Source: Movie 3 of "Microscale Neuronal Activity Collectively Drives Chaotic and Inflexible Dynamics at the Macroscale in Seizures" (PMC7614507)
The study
The authors image the brains of awake larval zebrafish, 6 days post fertilisation, at single-neuron resolution before and during seizures induced with pentylenetetrazole (PTZ, a GABA-A antagonist), and analyse how activity spreads through the network.

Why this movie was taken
Each fish was recorded in three consecutive 30 min blocks: spontaneous activity, then 5 mM PTZ, then 20 mM PTZ. This movie is a representative period from the 20 mM block. Tg(elavl3:H2B-GCaMP6s) larvae, lacking melanophores, express a calcium sensor in the nuclei of neurons (white, brighter when calcium rises). The larva is held in agarose, dorsal side up. Single panel, one 2-photon plane out of 10 (planes 15 µm apart), acquired at 2.73 frames per s and played at 2× speed; many file frames are repeats (1031 frames). Pixel size as acquired about 1.05 × 1.03 µm. No clock, scale bar or region labels; the time since PTZ was added is not stated.

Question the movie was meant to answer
How does neuronal calcium activity in this plane vary in space and time under 20 mM PTZ?

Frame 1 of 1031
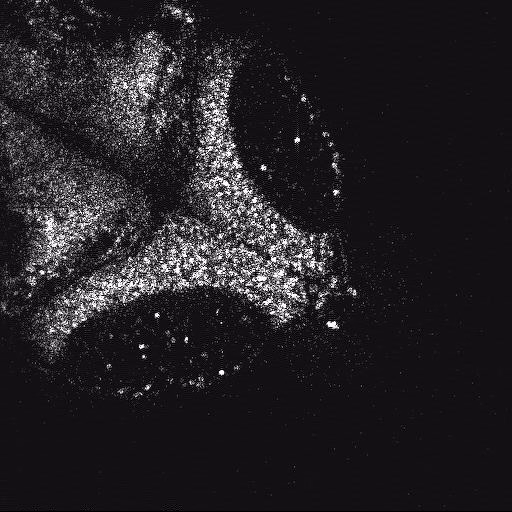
This dorsal plane cuts through the midbrain and hindbrain of a larval zebrafish, with the nose probably toward the point where the two bright bands meet. These bands are the densely packed cell-body layers of the left and right optic tectum. Each borders a dark, lens-shaped neuropil, where retinal axons contact tectal dendrites; it looks empty because H2B confines GCaMP6s to nuclei, and only scattered interneurons mark its interior and rim. Behind and between the diverging tectal layers lie two paler lobes, probably cerebellum, divided by the midline.

Normally, GABAergic neurons limit how far tectal excitation recruits neighbours, so activity stays in small groups. PTZ blocks GABA-A receptors, and this fish has already passed through 5 mM into 20 mM. The movie asks whether weakened inhibition lets activity spread through these regions, together or in sequence. The nuclear sensor reports spiking slowly, so brightness will outlast the bursts that cause it.

For now, both tectal layers glow moderately, with some brighter nuclei among dimmer neighbours, and the outer parts of the hindbrain lobes outshine their medial parts. No region is uniformly saturated, so this may be an interval between discharges, but one frame cannot separate calcium from uneven sensor expression or cell density.

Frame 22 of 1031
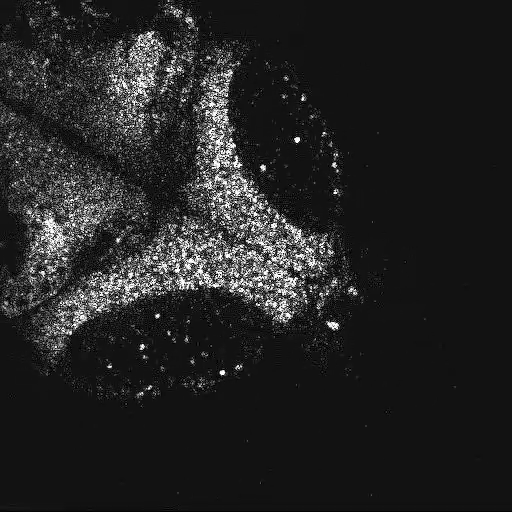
The hindbrain is between discharges for most of this interval, then starts a new one at its very end. Counting each frame as one acquisition, since no frame repeats its neighbour, about 7.7 s pass. Both presumed cerebellar lobes fade together by roughly a third, and in the last second or so they rise steeply on both sides of the midline at once. A slow bilateral fade followed by an abrupt joint rise is what nuclear GCaMP6s would report if many neurons stopped firing, cleared calcium and then fired again together.

The tectal cell-body layers follow in weaker form: their mix of bright and dim nuclei dims slightly, and they brighten as the lobes do. PTZ has weakened GABA-A inhibition, so excitation that would normally stay in small groups can recruit both regions, probably through commissural links or shared input. No front crosses the plane; at one image every 0.37 s, fast spread would look simultaneous. The rise is only beginning, so its peak and decay must decide whether it is a discharge or tissue moving through the optical section.

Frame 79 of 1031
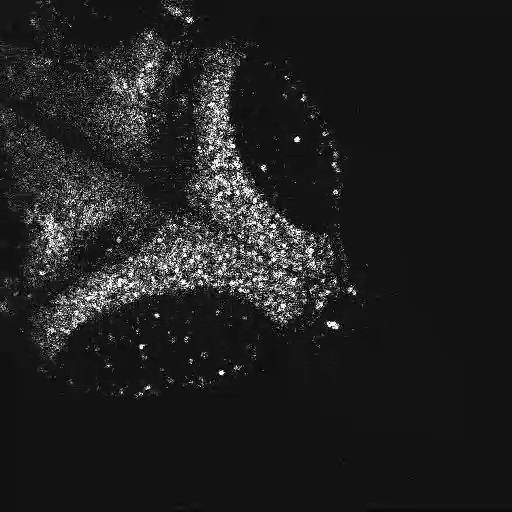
A discharge shared by hindbrain and tectum peaks about 1 s into this interval and then dies away over the next 20 s. The lobes reach roughly twice their resting brightness on both sides and decay smoothly, with a time constant near 4 s, as expected when firing stops and nuclear calcium clears. The same nuclei stay visible in the same places as they dim, and the cell rows in the gap between lobe and tectum dim with them; these cells probably belong to the recruited population.

The tectum joins and holds longer. Both tectal layers rise with the lobes, and about 5 s after the peak they are still close to it although the lobes have lost more than half their gain. They then sink slowly to about their earlier low. Continued tectal firing after the hindbrain has fallen silent could explain this, though the two populations could also clear calcium at different rates.

A small second rise, about 7 s after the peak, is clearest in the lobes and hardly shows in the tectal layers. Weakened inhibition therefore does not make every hindbrain burst a shared one. No travelling front is resolved.

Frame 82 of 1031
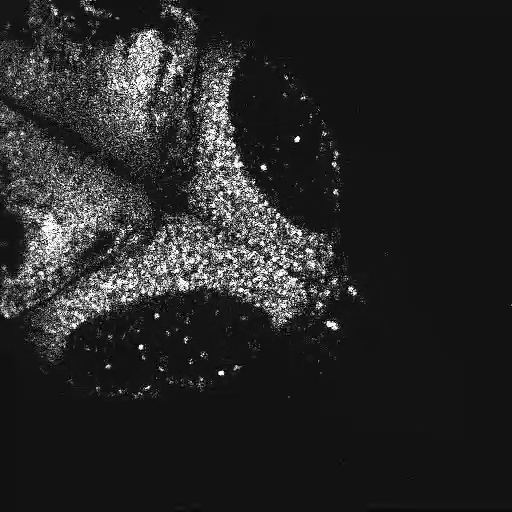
A second large discharge begins in both hindbrain lobes. In about 1.1 s, three acquisitions, the lobes climb from their low to near their previous peak, medial parts included, and left and right rise together. The cell rows beside the tectum brighten in the same step, so borders that were dark become outlined by active nuclei; the same rows were visible at the last peak.

The tectal layers brighten less, as dim nuclei fill in between the bright ones. Recruitment of most neurons rather than a few is what weakened GABA-A inhibition should allow, and the hindbrain shows it most strongly here.

The tissue also jolts by a little under 1 µm at the onset, much less than a nucleus is wide. A seizure-related twitch would do this, but no muscle is visible. Such a small shift alone poorly explains a doubling of brightness across both lobes; smooth decay afterwards would confirm calcium.

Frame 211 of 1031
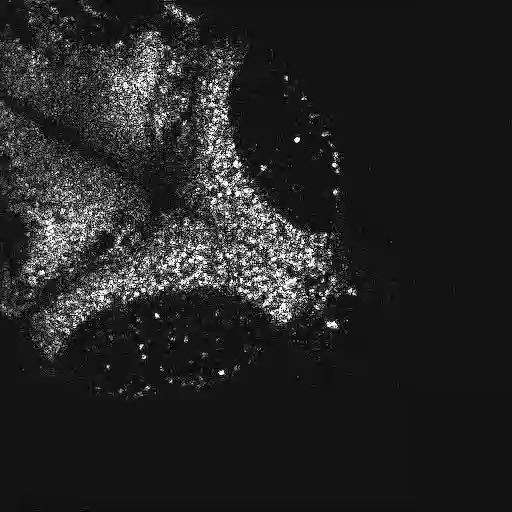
The hindbrain now fires in a repeating series of bilateral discharges. Over about 47 s the lobes first decay from the last one, then jump and fade five more times, at intervals of roughly 5 to 11 s, and are back at a low when the interval ends. Each rise takes about 2 s or less and each fall lasts several seconds. Left and right always move together. This sawtooth is the signature of brief synchronous bursts, each followed by slow clearance of nuclear calcium; when the next burst comes early, it starts before the last has fully cleared.

The nuclei stay in place through the series, and the cell rows between lobe and tectum brighten at every burst and dim after it in the same arrangement. They are therefore probably active neurons, not tissue rocking through the section. Brief jolts of up to about 1 µm accompany a few onsets but not all, so movement seems to accompany some discharges rather than create them.

The tectum rises with every burst too, by a smaller fraction, along both layers. Hindbrain and midbrain are thus repeatedly recruited together under PTZ, without a resolved leader or travelling front.

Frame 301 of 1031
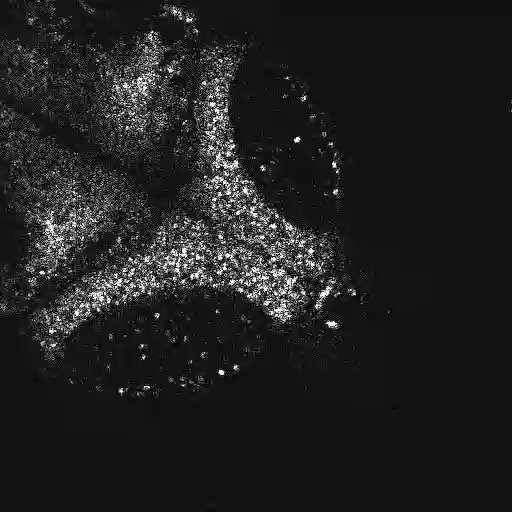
The rhythm of shared discharges continues: over about 33 s the lobes fire four clear bursts and one small one, 4 to 10 s apart, then go about 7 s without firing and fade to a new low. Because the bursts are closely spaced, calcium does not return to rest between them, so the lobes stay bright on average until that final pause. The last fall takes several seconds, which fits nuclear calcium clearance.

The tectal layers follow each burst on both sides. Their front end, where the two layers meet, grows brighter from burst to burst before everything dims in the pause, which suggests recruitment there is increasing. No front travels across the plane.

An elongated bright structure appears at the front of the tectum and is bright at the end, exactly when lobes and tectal layers are dimmest. It therefore does not follow the shared discharges. It could be a cell with its own calcium rise, or tissue just entering the section locally. The neuropil neurons around it keep their positions and most keep their brightness, which argues against a general change of depth.

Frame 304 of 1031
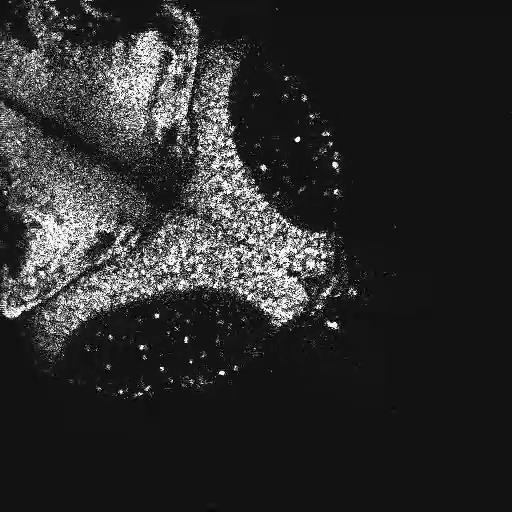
The strongest recruitment of the tectum so far begins here, together with a large hindbrain discharge. Within about 1.1 s, three acquisitions, both lobes rise steeply and the two tectal layers brighten along their whole length, including the front where they meet. Formerly dim nuclei fill in between the bright ones, as expected when weakened GABA-A inhibition lets excitation reach most neurons rather than small groups. The preceding pause of several seconds may have let neurons and synapses recover, which could explain the size of the response; that is a guess.

Left and right rise together and no front is visible. At this frame rate a spread taking a few hundred milliseconds would look simultaneous, so the starting region stays unknown.

The tissue jolts by a bit under 1 µm at the onset, perhaps from a contraction, but the neuropil neurons and the nuclei of both regions stay recognisable. The widespread rise is therefore mainly calcium.

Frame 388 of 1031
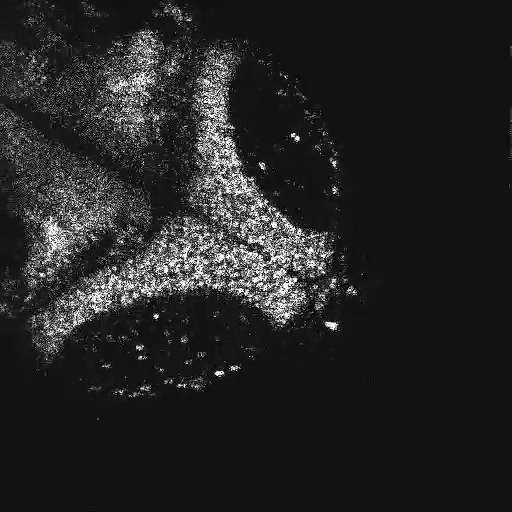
The tectum enters a sustained active state while the hindbrain keeps discharging. Over about 31 s the lobes peak, decay and fire three more bursts 6 to 10 s apart, then decline unevenly to a low. The tectal layers rise with every burst, but between bursts they fall back only part of the way, to a floor clearly above their earlier one. They stay raised until the last 2 to 3 s, when they dim along with the lobes.

Hindbrain brightness is no higher on average than before, so this plateau belongs to the tectum. Continued firing between the shared bursts would produce it; so would bursts arriving before nuclear calcium has cleared, but bursts just as close in the preceding series did not raise the tectum this much. Under PTZ, tectal circuits may be sustaining their own excitation, with hindbrain bursts adding to it.

Scattered neurons in both neuropils hold their places and brightness throughout, so a change of depth is a poor explanation. No travelling front is resolved.

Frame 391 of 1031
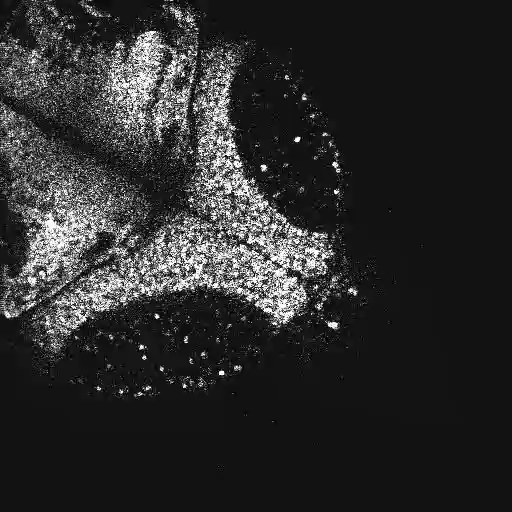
Another shared discharge begins, and the head probably twitches with it. In about 1.1 s both hindbrain lobes climb most of the way from their low to a peak, with cell rows lighting up in the gap to the tectum. Both tectal layers brighten in the same step, most at the front.

The tissue is briefly displaced by about 1 µm at the onset, the largest such jolt so far, and has returned by the last frame; the scattered neuropil neurons move with it. Calcium cannot move cells, so this is mechanical, perhaps a contraction driven by the discharge, though no muscle is visible. The jolt lasts a second or less while the brightness keeps rising after the tissue is back in place, so it cannot account for the lobe and tectal rise.

This large burst follows a decline to a low, as the previous strong one did. Left and right again rise together, with no visible front.

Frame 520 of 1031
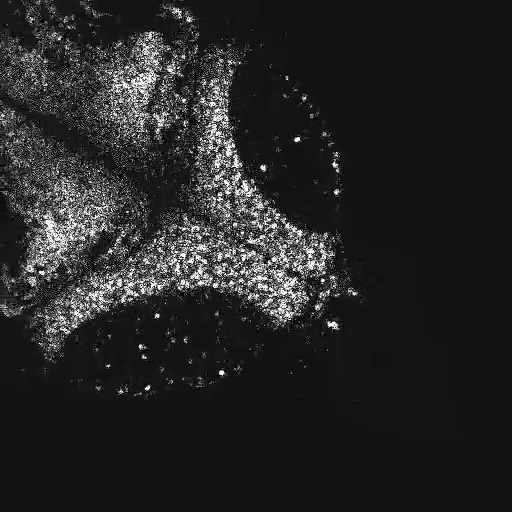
After this discharge the network falls into its longest lull since the series began, then resumes rapid bursting. The lobes decay with a time constant near 4 s and stay low, with only two small partial rises, for about 20 s. The tectum first holds its raised level for several seconds and then sinks too, so its sustained state ends without any new large burst to maintain it. Exhaustion of transmitter, slow potassium currents or other brakes that do not need GABA-A receptors could produce such a pause, but the movie does not report them.

In the second half a large burst starts abruptly in both lobes and four more follow at 4 to 6 s intervals, one of them small. The tectal layers rise with each, on both sides, and dim in between, without regaining their earlier plateau. The brain is decaying from the last burst when the interval ends.

The cell rows beside the tectum fade during the lull and light up at every burst in the same arrangement. A brief jolt of under 1 µm marks the first burst after the lull. No travelling front appears.

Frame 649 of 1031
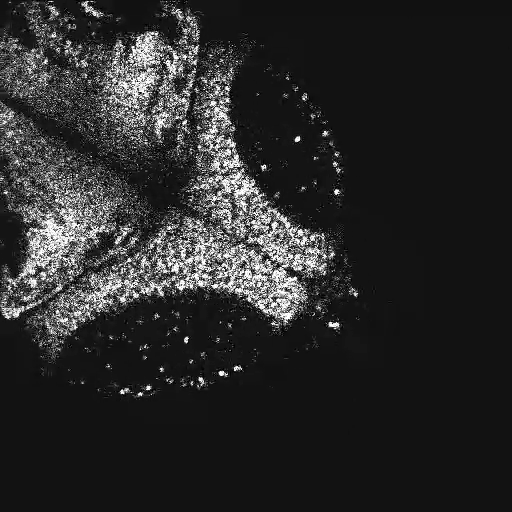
Shared discharges continue at a fairly steady pace, and the brain once changes depth or tilt for good. Over about 47 s the lobes fire seven clear bursts and one small one, mostly 6 to 9 s apart, and are rising towards another peak at the end. Both tectal layers brighten with nearly every burst; the strongest tectal response comes after about 7 s without a burst, around the middle of the interval. Between bursts the tectum falls back, so the earlier sustained state has not returned.

About 35 s in, several bright neurons in one neuropil drop to less than half their brightness within two acquisitions and do not recover their old level, while cells along the neuropil rim become brighter. The tectal nuclei sampled also change somewhat. This abrupt, lasting replacement of one set of cells by another is what a real shift of the optical section looks like, and the repeated bursts do not resemble it: they leave the cell pattern recognisable and decay smoothly. After the shift the lobes peak slightly lower, probably because the section now cuts them differently.

Left and right stay in step and no travelling front is resolved.

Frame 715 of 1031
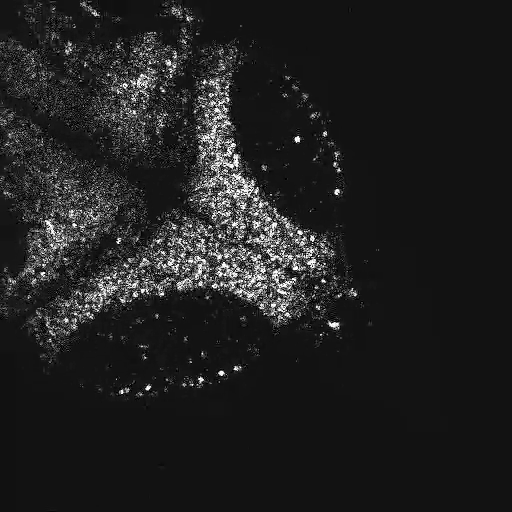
The paired regions keep discharging together. Over about 24 s the lobes pass a peak, then fire three more bursts 5 to 7 s apart, and finally decay for about 6 s to a low. Both tectal layers and their front rise and fall with each burst, so the dimming in between is calcium clearing from a shared burst rather than independent silence of one region. Each fall takes several seconds, as slow nuclear GCaMP6s should.

One neuropil neuron, dimmer since the shift of depth, now brightens at each burst and fades after it, while the brightest neuron in the same neuropil stays near the top of the display range and so cannot show a rise. Neuropil neurons are thus probably recruited with the cell-body layers, although a cell at the edge of the section would also be the most sensitive to tiny movements.

At the end the cell rows beside the tectum are nearly dark along with the lobes. The pause resembles those that preceded earlier large bursts. No travelling front is visible.

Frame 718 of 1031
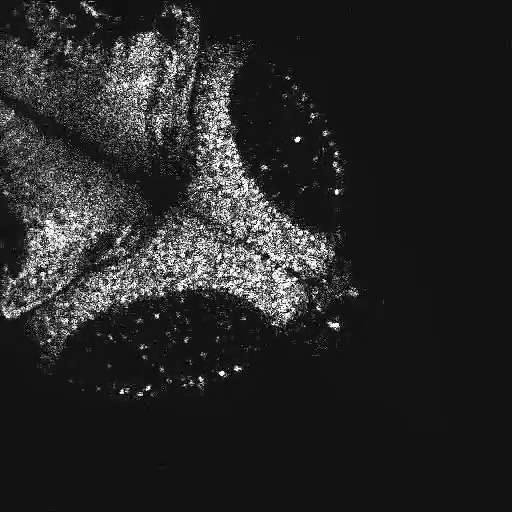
A large shared discharge starts after the pause. In about 1.1 s, three acquisitions, both hindbrain lobes rise steeply from their low, and both tectal layers brighten along their length, with dim nuclei filling in between bright ones; the front of the tectum gains most. This is the widespread recruitment expected when GABA-A inhibition is weakened, and it resembles the strong tectal response that followed an earlier pause of similar length.

Unlike some earlier onsets, this one comes without a measurable jolt of the tissue, so a large discharge does not need a movement to appear in this plane. The cell rows beside the tectum and small neurons in the neuropil light up together with the lobes, which suggests they are recruited as well.

Strong bursts have now followed pauses several times. Recovery of synapses or of excitability during the pause could explain this, but a few examples do not establish it. No front is resolved, so neither region can be said to lead.

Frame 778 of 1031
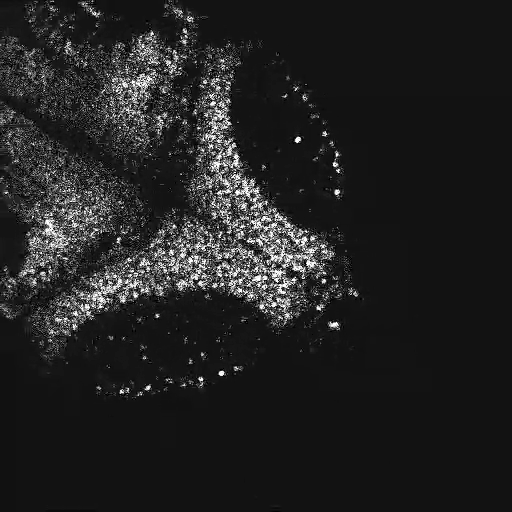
The discharge dies away and two more follow over about 22 s, at intervals of about 7 and 9.5 s, before the lobes fade to a low. Each burst appears in both lobes and both tectal layers, and each decays over several seconds as nuclear calcium clears. The longer second gap contains a slow, uneven decline rather than a smooth one, so some hindbrain neurons may fire between the shared bursts.

The tectum falls back clearly between bursts and again at the end, so no sustained tectal state has formed this time, although the burst that opened the interval was strong. Strong recruitment is therefore not enough to hold the tectum in raised activity.

The tissue stays still throughout, and the cell rows between lobe and tectum dim and brighten in place with the bursts. No travelling front crosses the plane.

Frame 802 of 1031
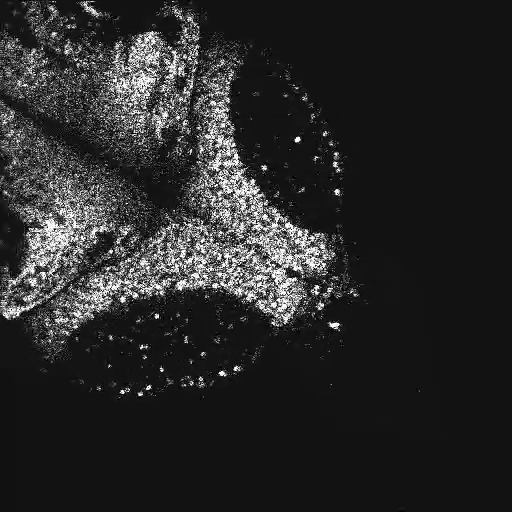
Two complete discharges begin in this interval of about 9 s. The lobes rise within 1.5 s or so, decay over about 5 s to a low, then rise again on both sides as the interval ends, about 7 s after the first onset. That spacing is ordinary for this series.

The tectal layers follow both bursts, brightening along their length, sinking almost to their starting level and brightening again. Rise and decay have the time course of the sensor, and the tissue does not shift measurably at either onset. The reopening and filling of dark spaces between tectal nuclei is therefore best read as calcium leaving and re-entering many neurons, with the steadily bright ones probably more strongly labelled or more active.

The cell rows beside the tectum and small neurons in one neuropil light up in the same positions at both bursts, so the same population is probably recruited each time. Left and right rise together, without a visible front.

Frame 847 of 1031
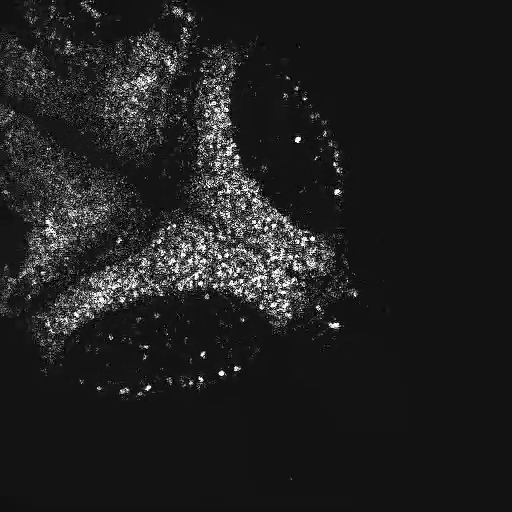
The second discharge decays, one more follows and decays in turn, over about 16.5 s. The lobes fade, pause in mid-decline for about 2 s as if some neurons were still firing, then sink; they fire again on both sides and fade for about 6.5 s to a low. The tectal layers rise and fall with them, and end as low as in earlier pauses, so excitation has subsided in both regions.

At the start, just after the tectum fires, an elongated structure at the front of the tectum flares. It rises to the top of the display range within about 2 s, together with a few cells beside it at the midline, and fades over several seconds. Its neighbours do not move, and the time course is like that of the sensor, so this is probably a calcium rise in one elongated cell or a tight row of nuclei. It was fainter when seen earlier, during a pause, so it does not simply echo every shared burst.

The tissue stays still and no travelling front appears.

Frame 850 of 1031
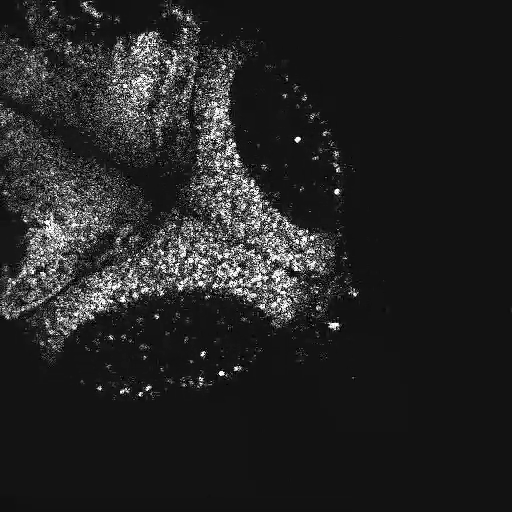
A new shared discharge begins after a pause of about 6.5 s. Within about 1.1 s both hindbrain lobes brighten, medial parts included, and the cell rows beside the tectum light up with them. The tectal layers gain many dim nuclei between the bright ones, which fits recruitment of most neurons under weakened GABA-A inhibition; the bright nuclei that had stood out near the lobes now look less prominent because their neighbours have brightened.

No measurable shift of the tissue accompanies this onset, so movement is not needed to explain it. A small change of depth cannot be excluded from one step, but earlier onsets that looked like this were followed by the smooth decay expected of the sensor.

As before, left and right rise together, and the step between images is too long to show which region fires first.

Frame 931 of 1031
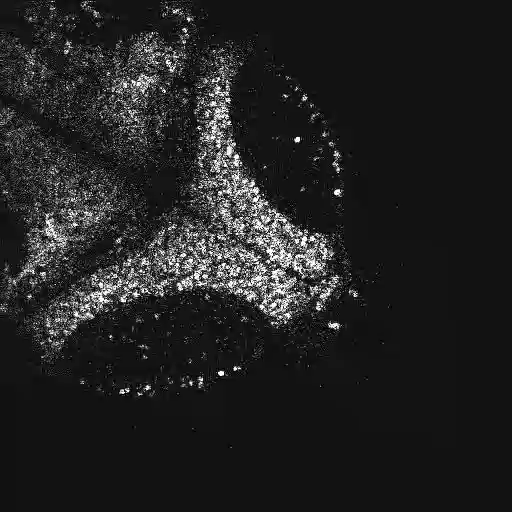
Discharges now come more slowly, and the third of them drives the tectum to its brightest level so far. Over about 30 s the lobes peak and decay, then fire twice more, with roughly 10 to 12 s between onsets instead of the earlier 5 to 9 s, and fade to a low. The decays are uneven, with shoulders, so some firing probably continues between bursts.

After the last burst the tectal layers keep climbing to a maximum and stay near it for about 3 s while the lobes lose a third or more of their gain. Here the tectum outlasts the hindbrain, which suggests prolonged tectal firing rather than a passive echo. It then dims within about 4 s.

The elongated structure at the tectal front flares with this tectal maximum, from dim to the top of the display range in under 1.5 s, together with midline cells beside it, and remains bright for several seconds. The cells around it stay in place, so a calcium rise is more likely than a return to some other depth. Its flares have accompanied strong tectal activation twice. No travelling front appears.

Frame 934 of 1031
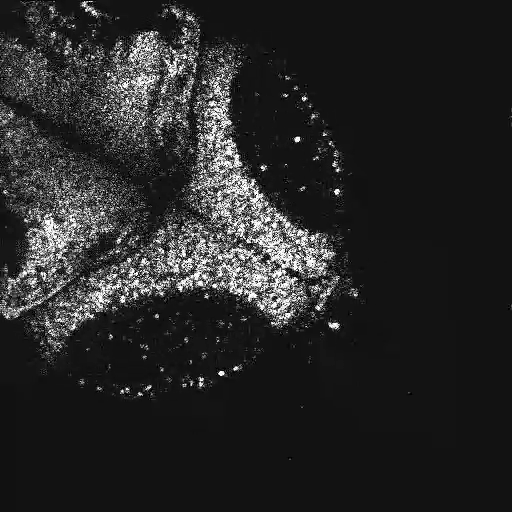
Another shared discharge begins, about 9.5 s after the last. In about 1.1 s both hindbrain lobes rise, the cell rows beside the tectum light up in their usual arrangement, and both tectal layers fill in between their bright nuclei. Neurons scattered in the neuropil brighten with them, including one that was barely detectable in the pause. The tissue does not shift measurably.

The sequence of fast bilateral rise and slow decay has recurred often enough to identify it as the plane's main activity pattern: brief synchronous bursts reaching hindbrain and midbrain together. In other work with cytosolic GCaMP6s, 15 mM PTZ produces large, regularly paced calcium peaks that are synchronous across tectum, cerebellum and medulla and coincide with strong tail movements, while the agarose-held head stays very stable (PMC5465210). The tail is not imaged here, so convulsions accompanying these bursts remain likely but unseen.

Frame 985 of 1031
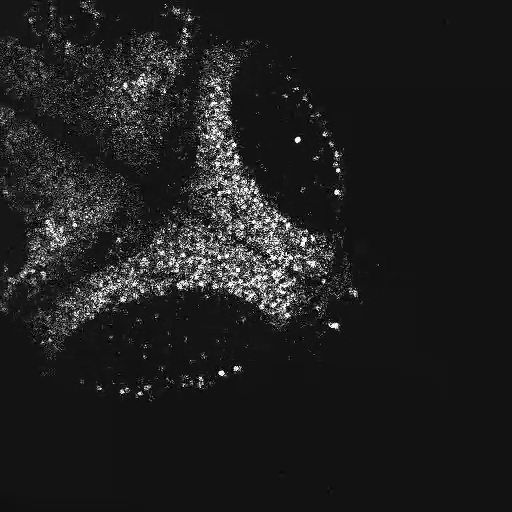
Two discharges decay in this interval of about 19 s, and the second is followed by the deepest hindbrain low of the recording so far. The lobes fade over about 5 s, fire again on both sides, then decline for about 11 s with one small shoulder. With no further burst, nuclear calcium has time to clear more completely than in the shorter gaps.

The tectal layers rise with the second burst and fall after it. About 4 s into the final decline they partly recover, while the lobes barely change, and then dim within about 4 s. That partial rise suggests some tectal firing between the shared bursts. At the end, dark spaces separate the bright nuclei again, which marks many neurons returning to low calcium.

The neuropil neuron that follows the bursts fades with them. The tissue is still, and no travelling front appears. A long pause like this has preceded strong bursts before.

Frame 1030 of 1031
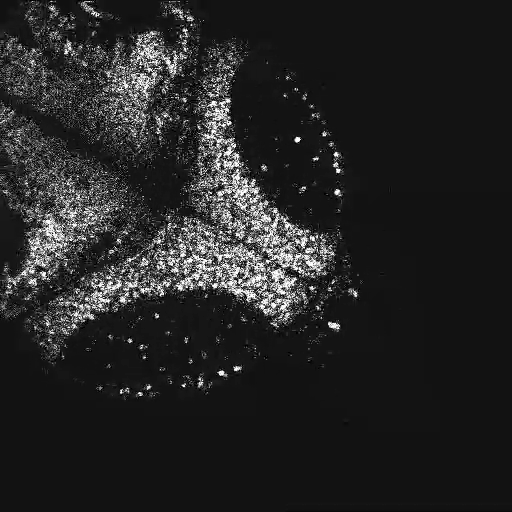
The pause ends in the strongest tectal response of the movie. Over these last 16.5 s the lobes fire two bursts about 9.5 s apart and are fading at the end. With the first, both tectal layers and especially their front brighten more than at any earlier onset, as most nuclei join in. The lobe rise is also large. Recovery during the preceding long pause may have allowed this; with inhibition weakened, the remaining limit on a burst could be how far excitatory synapses have recovered.

The lobes and tectum then decline together to an uneven plateau before the second, smaller burst. Tectal brightness stays above its level in most earlier pauses, so some firing probably continues between the two.

The cell rows beside the tectum brighten and fade in place, with at most a slight jolt at the second burst. Overall, this plane shows recurrent synchronous discharges of both hindbrain lobes that recruit the tectum each time to a varying degree under 20 mM PTZ. No travelling front or leading region can be resolved.

